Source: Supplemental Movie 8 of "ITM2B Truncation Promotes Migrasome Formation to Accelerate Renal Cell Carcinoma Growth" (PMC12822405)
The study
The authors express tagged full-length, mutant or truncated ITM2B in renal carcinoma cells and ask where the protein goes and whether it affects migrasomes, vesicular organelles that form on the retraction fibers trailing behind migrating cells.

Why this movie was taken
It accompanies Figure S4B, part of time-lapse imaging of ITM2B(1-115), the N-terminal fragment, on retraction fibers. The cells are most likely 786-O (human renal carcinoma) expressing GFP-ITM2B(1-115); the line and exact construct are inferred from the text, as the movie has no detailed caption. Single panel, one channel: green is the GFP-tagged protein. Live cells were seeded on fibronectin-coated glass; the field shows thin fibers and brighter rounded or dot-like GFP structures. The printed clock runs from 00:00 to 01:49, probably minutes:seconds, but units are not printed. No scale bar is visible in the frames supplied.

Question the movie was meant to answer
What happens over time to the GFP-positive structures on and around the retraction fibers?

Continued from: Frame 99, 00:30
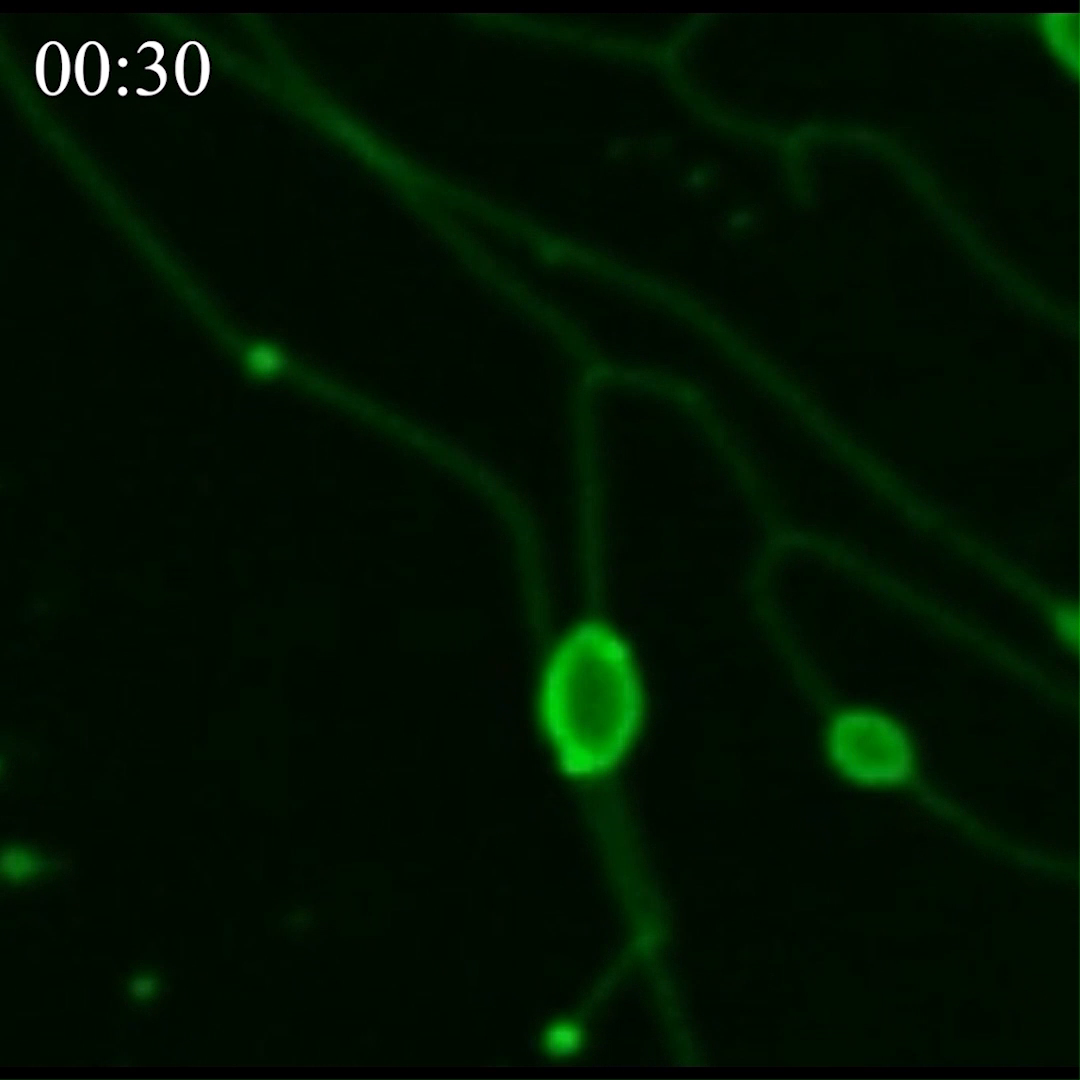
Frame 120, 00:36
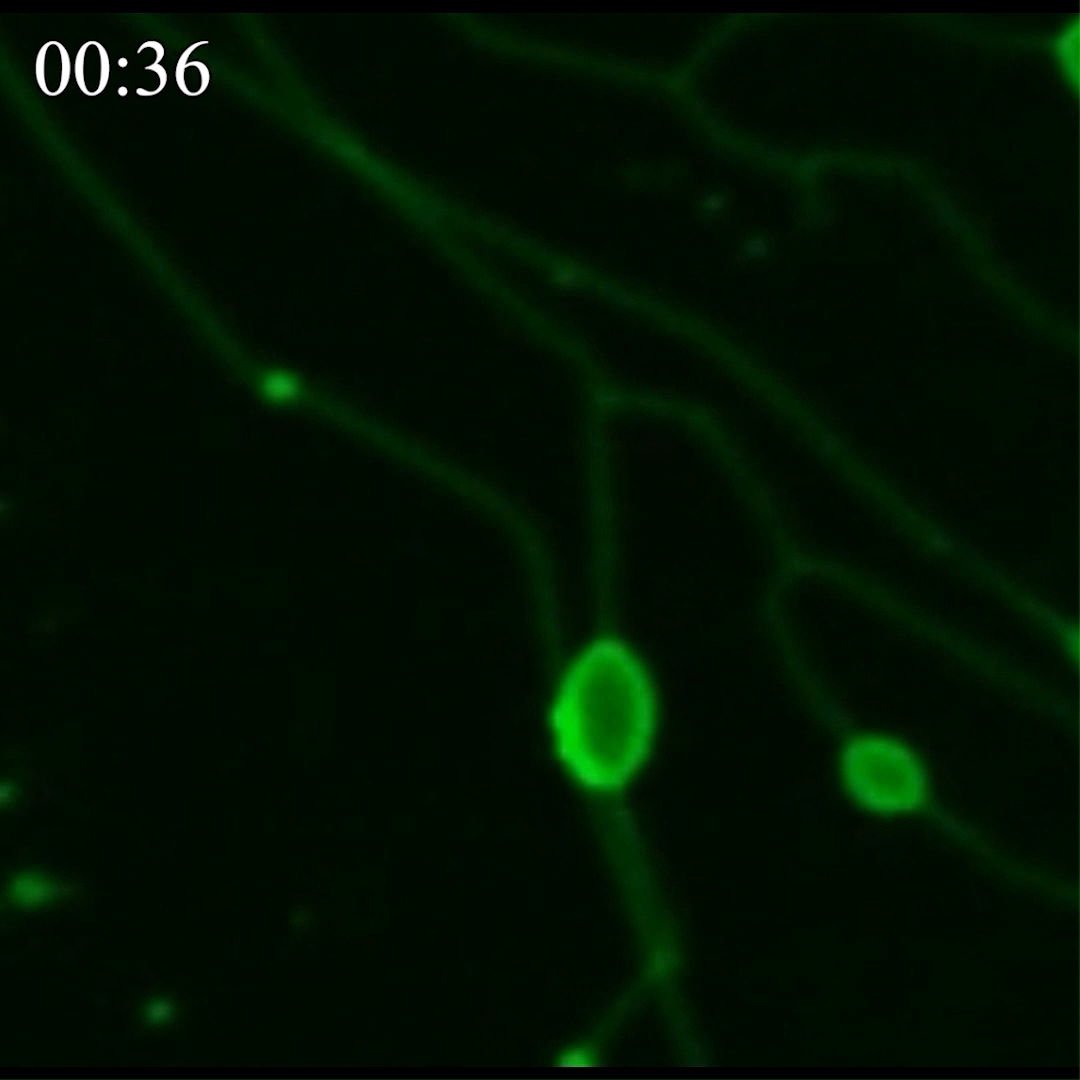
Two bodies or domains carrying ITM2B(1-115) on the large vesicle now behave differently: one lingers while another roams. The left flank is thickened by 00:32 and still carries a bulge at 00:36, which shifts only slightly downward at the end. This dwell is longer than most earlier ones, so the material may be temporarily held there, perhaps near the adjoining left-hand fiber, although successive bodies stopping at the same place could look alike.

Opposite it, a bright spot moves from the right shoulder at 00:30 down to mid-flank by 00:32, then is back at the shoulder at 00:33. A spot lies just inside the upper pole at 00:34 and near the center at 00:35, then none is visible inside at 00:36. If this is one body, it reversed direction and crossed the vesicle's face, as expected for diffusion over the membrane or within the lumen; one focal plane cannot separate these.

The vesicle keeps its attachments, without visible release, but in the image at 00:36 both its poles have stepped toward the branch point above it by roughly a fifteenth of its length. The neighbouring fiber's mobile swelling has stopped and now sits still, so its wandering alternates with holds.

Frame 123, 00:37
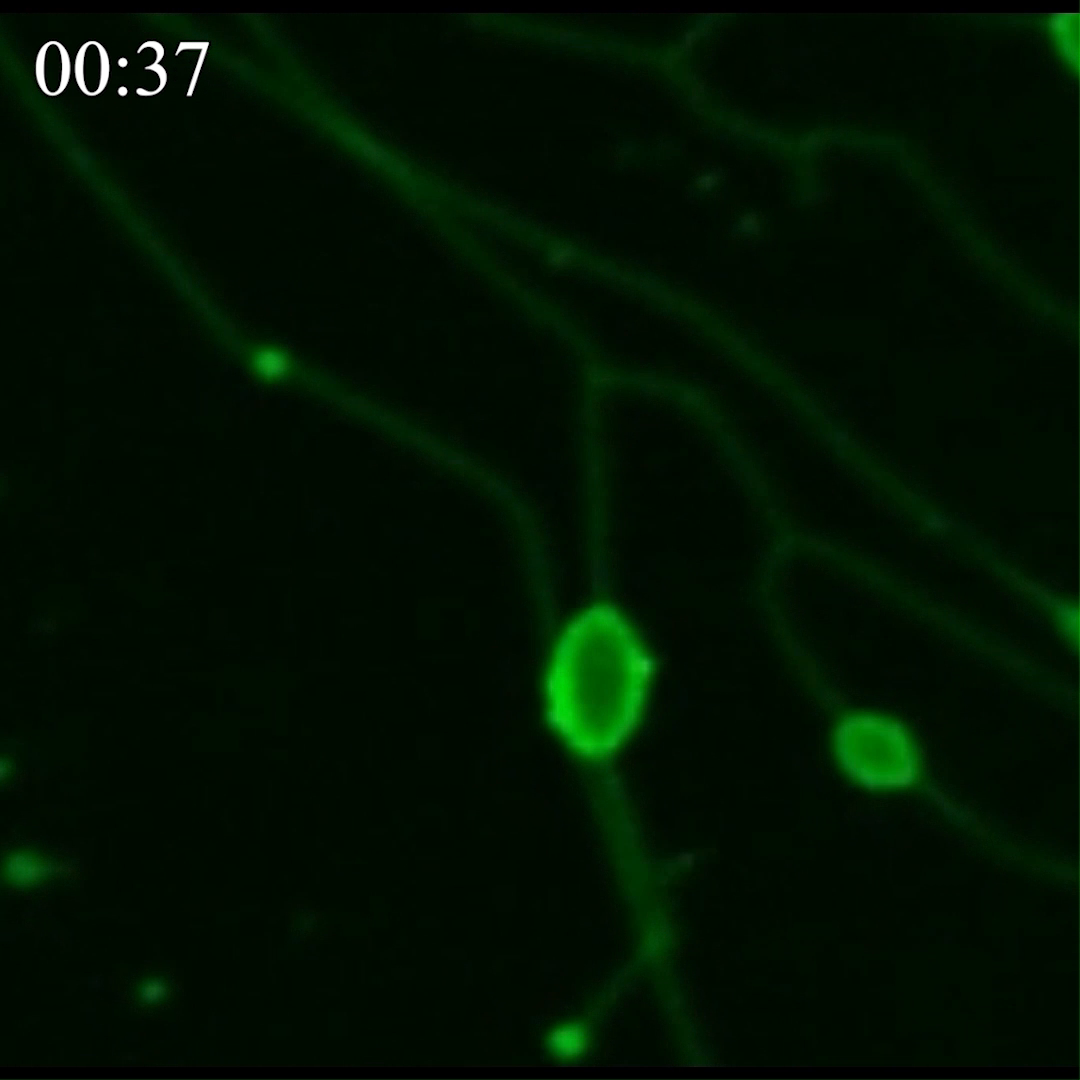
The large vesicle slides along its fiber toward the branch point above it. Having started to move at 00:36, it now jumps further at 00:37, and both poles end up about 20 pixels, or an eighth to a seventh of its length, closer to the branch. The branch point itself, the smaller vesicle and the fiber puncta follow only the shared drift, so this is movement of the vesicle on an anchored network. Such a sudden step fits a release of tension or adhesion on the lower side, or a tug from above; a gradual flow of membrane would more likely have moved it smoothly.

A faint short wisp stands out from the lower fiber in this same image. A side tubule springing loose as the vesicle let go would explain both, but the wisp could also be a passing particle or a tubule swinging into focus, and coincidence is possible. Nothing links it to shedding, and the vesicle stays attached to its fibers.

Meanwhile a compact knob carrying ITM2B(1-115) juts from the right shoulder, a site used before, while the left-flank thickening persists and spreads lower. The left flank's continued brightness supports temporary holding there, and shows that this material was carried along with the vesicle.

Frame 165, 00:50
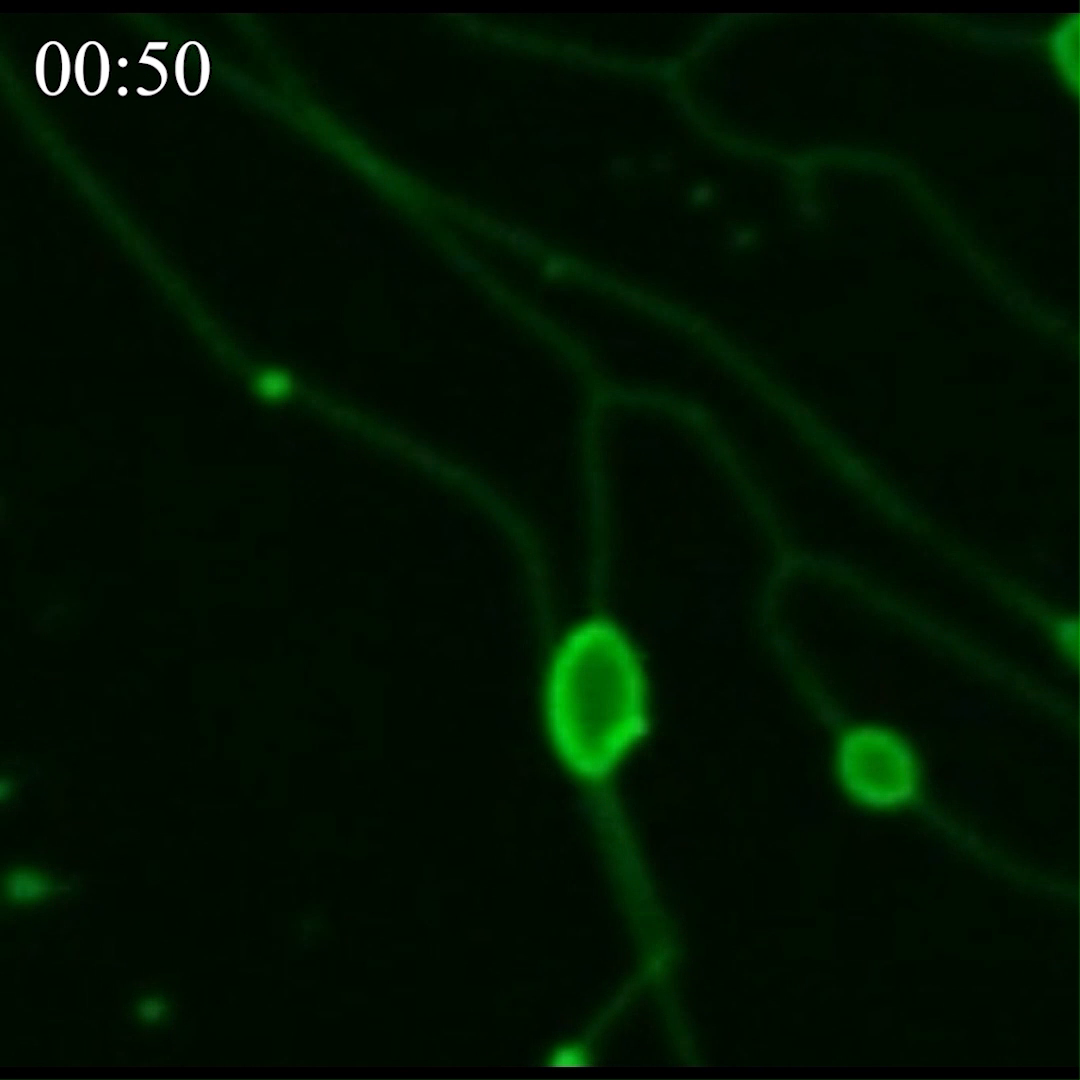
The large vesicle stays where it slid, close to the branch point, and even creeps slightly further by 00:47, so the step at 00:36–00:37 was a lasting change of position and not a brief tug. It is now also about 5% longer than before the step with the same width, as if drawn out along the fiber.

The hold on its left flank proves temporary. ITM2B(1-115) material there still bulges at 00:39 and 00:41, appears more inward at 00:43, and is gone by 00:44, although a small bulge revisits that side at 00:46. Having been there since about 00:32, the first material was probably confined by weak, reversible contacts, although a succession of bodies remains possible.

On the opposite side, bright sites lie on the shoulder at 00:43, just inside it at 00:46, at mid-flank by 00:47, and on the shoulder again at 00:48. At 00:49 the shoulder and low flank are bright together, so at least two bodies or curved domains share this side, and by 00:50 only the low knob remains. The rim between it and the lower pole looks flattened, so local curvature is changing, not just protein density.

On the long neighbouring fiber, the mobile swelling leaves its hold at 00:43 and wanders again. The wisp is gone by 00:38. Attachments persist without visible release, and the smaller vesicle stays knob-free.

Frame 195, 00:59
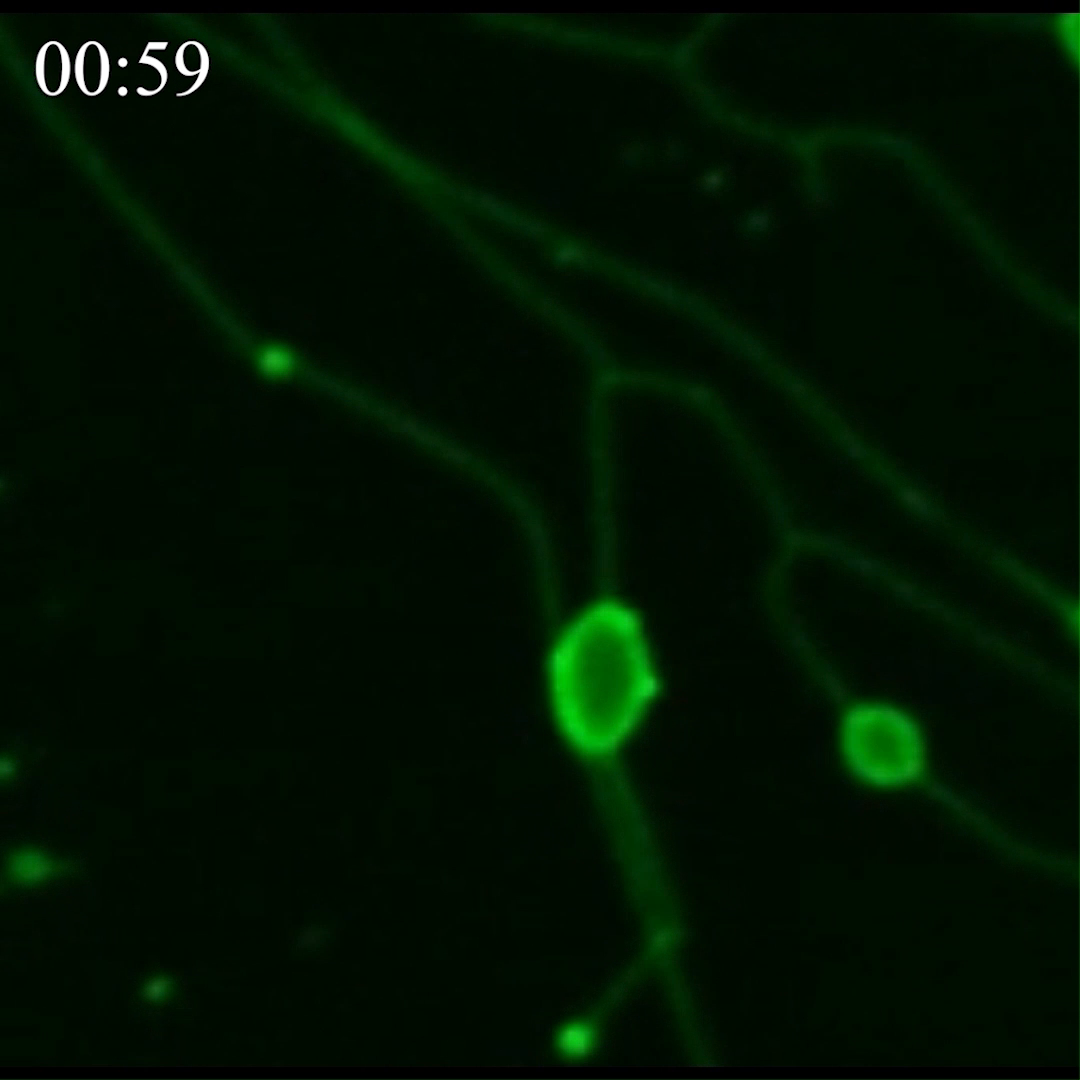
The body or curved domain carrying ITM2B(1-115) on the large vesicle's right flank reverses course. Low on the flank at 00:50, it juts out slightly higher at 00:51 and sits at mid-flank by 00:53, reaching inward from the rim. If this is the body that seemed to slide down earlier, its return favours back-and-forth diffusion over directed transport. That flank is smooth by 00:55.

Activity then shows on the left: the lower rim thickens inward at 00:55, beads into small bumps toward the base at 00:56, and by 00:58 the left shoulder is angular instead. At 00:59 a knob protrudes again at right mid-flank, with thickenings beside the upper pole and at the left shoulder. Three simultaneous sites suggest at least three mobile bodies or domains, and the angular outline shows they bend the membrane locally.

The vesicle keeps its size, its distance from the branch point and its attachments, without visible release. The smaller vesicle again stays knob-free.

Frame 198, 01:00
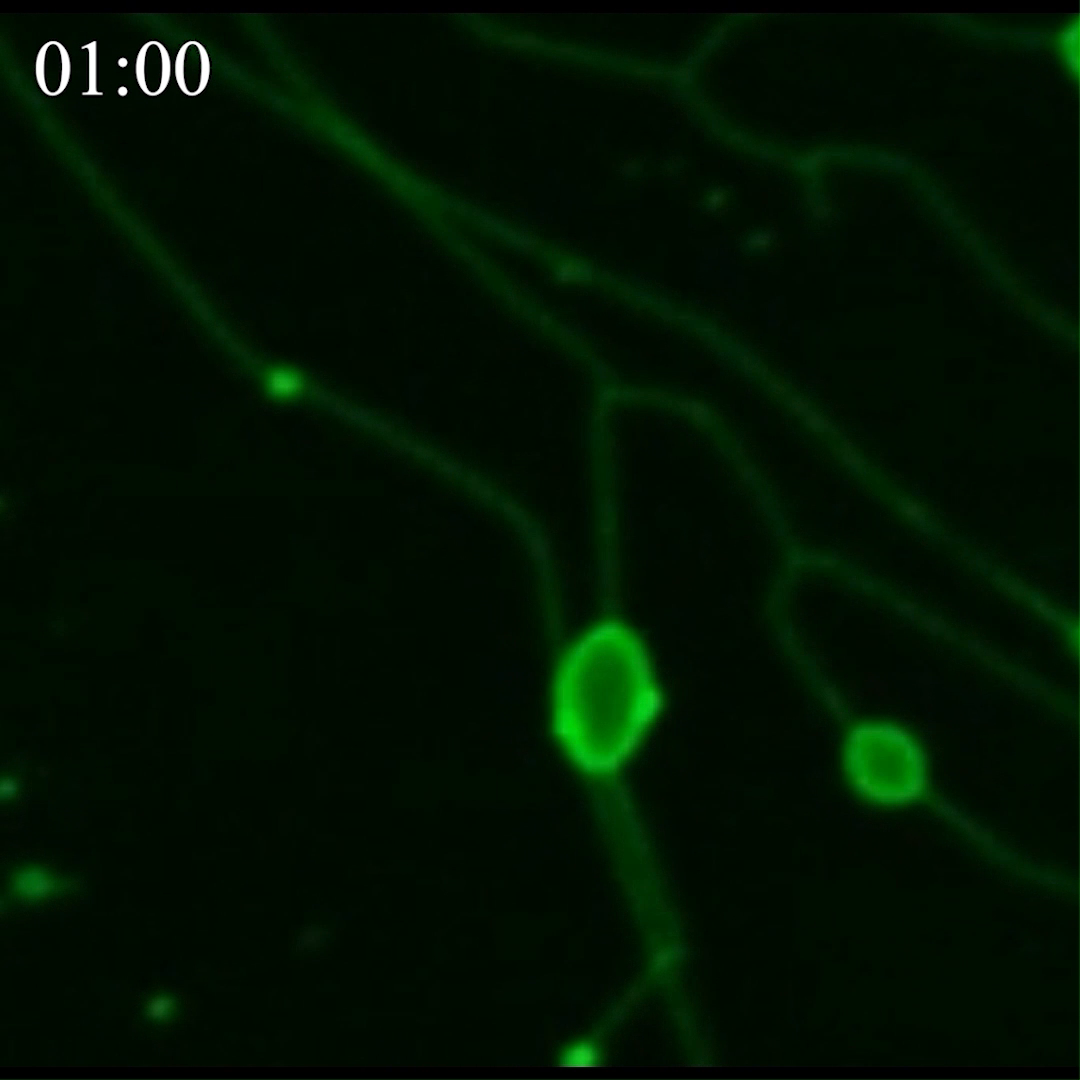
The large vesicle redistributes part of its ITM2B(1-115) material in a single image update while the rest stays put. The knob at right mid-flank persists but looks broader and reaches further inward, as if the small body or curved domain were settling against the rim. On the other side, the left-shoulder thickening disappears and a bump appears low on the left flank, while the material beside the upper pole evens out. The shoulder body may have slid down the membrane, but one step cannot separate that from one body leaving focus and another entering it.

Opposite flanks changing differently at the same moment fits independent diffusion, with each body held only briefly and locally, better than a flow carrying everything around the vesicle. The vesicle keeps its size and fiber attachments, with no visible release. The smaller vesicle stays smooth, and both vesicles move essentially with the network, so the larger shift this time is drift.

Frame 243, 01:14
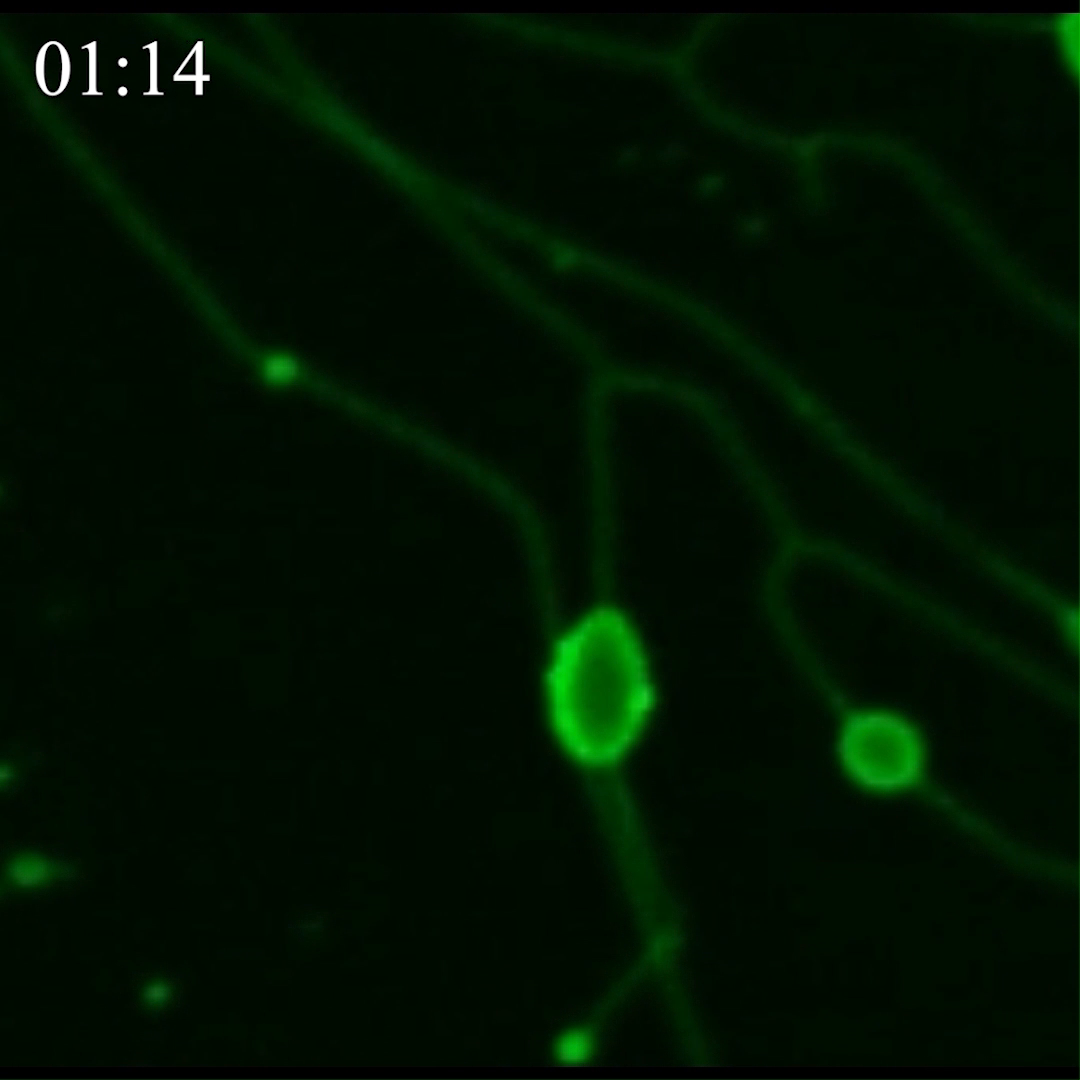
The mobile swelling carrying ITM2B(1-115) on the long neighbouring fiber makes its longest run so far, then stops. It shifts slightly away from the fixed punctum on that fiber by 01:02, reverses by 01:05, has come about one large-vesicle length closer by 01:07, and then holds there to 01:14. Runs and holds alternate as they did earlier, which fits a membrane bulge or small cargo that diffuses along the tube and is caught now and then, probably by weak contacts; its identity between frames is inferred.

On the large vesicle, the right-flank knob is gone at 01:02, back at 01:05 and again at 01:14. No fiber is visible there, so a fiber junction is not needed for repeated visits. The necks are visited too. A knob sits at the lower neck at 01:01 and again at 01:07, and at 01:04 bright material pokes a short way up into the upper fiber, then is gone from it in the next image. Material can therefore reach into a neck, but no punctum travels on along either fiber, so escape is unsupported, though a fast passage could be missed. By 01:09 the left flank bulges. The vesicle stays intact and attached, and its smaller neighbour remains smooth.

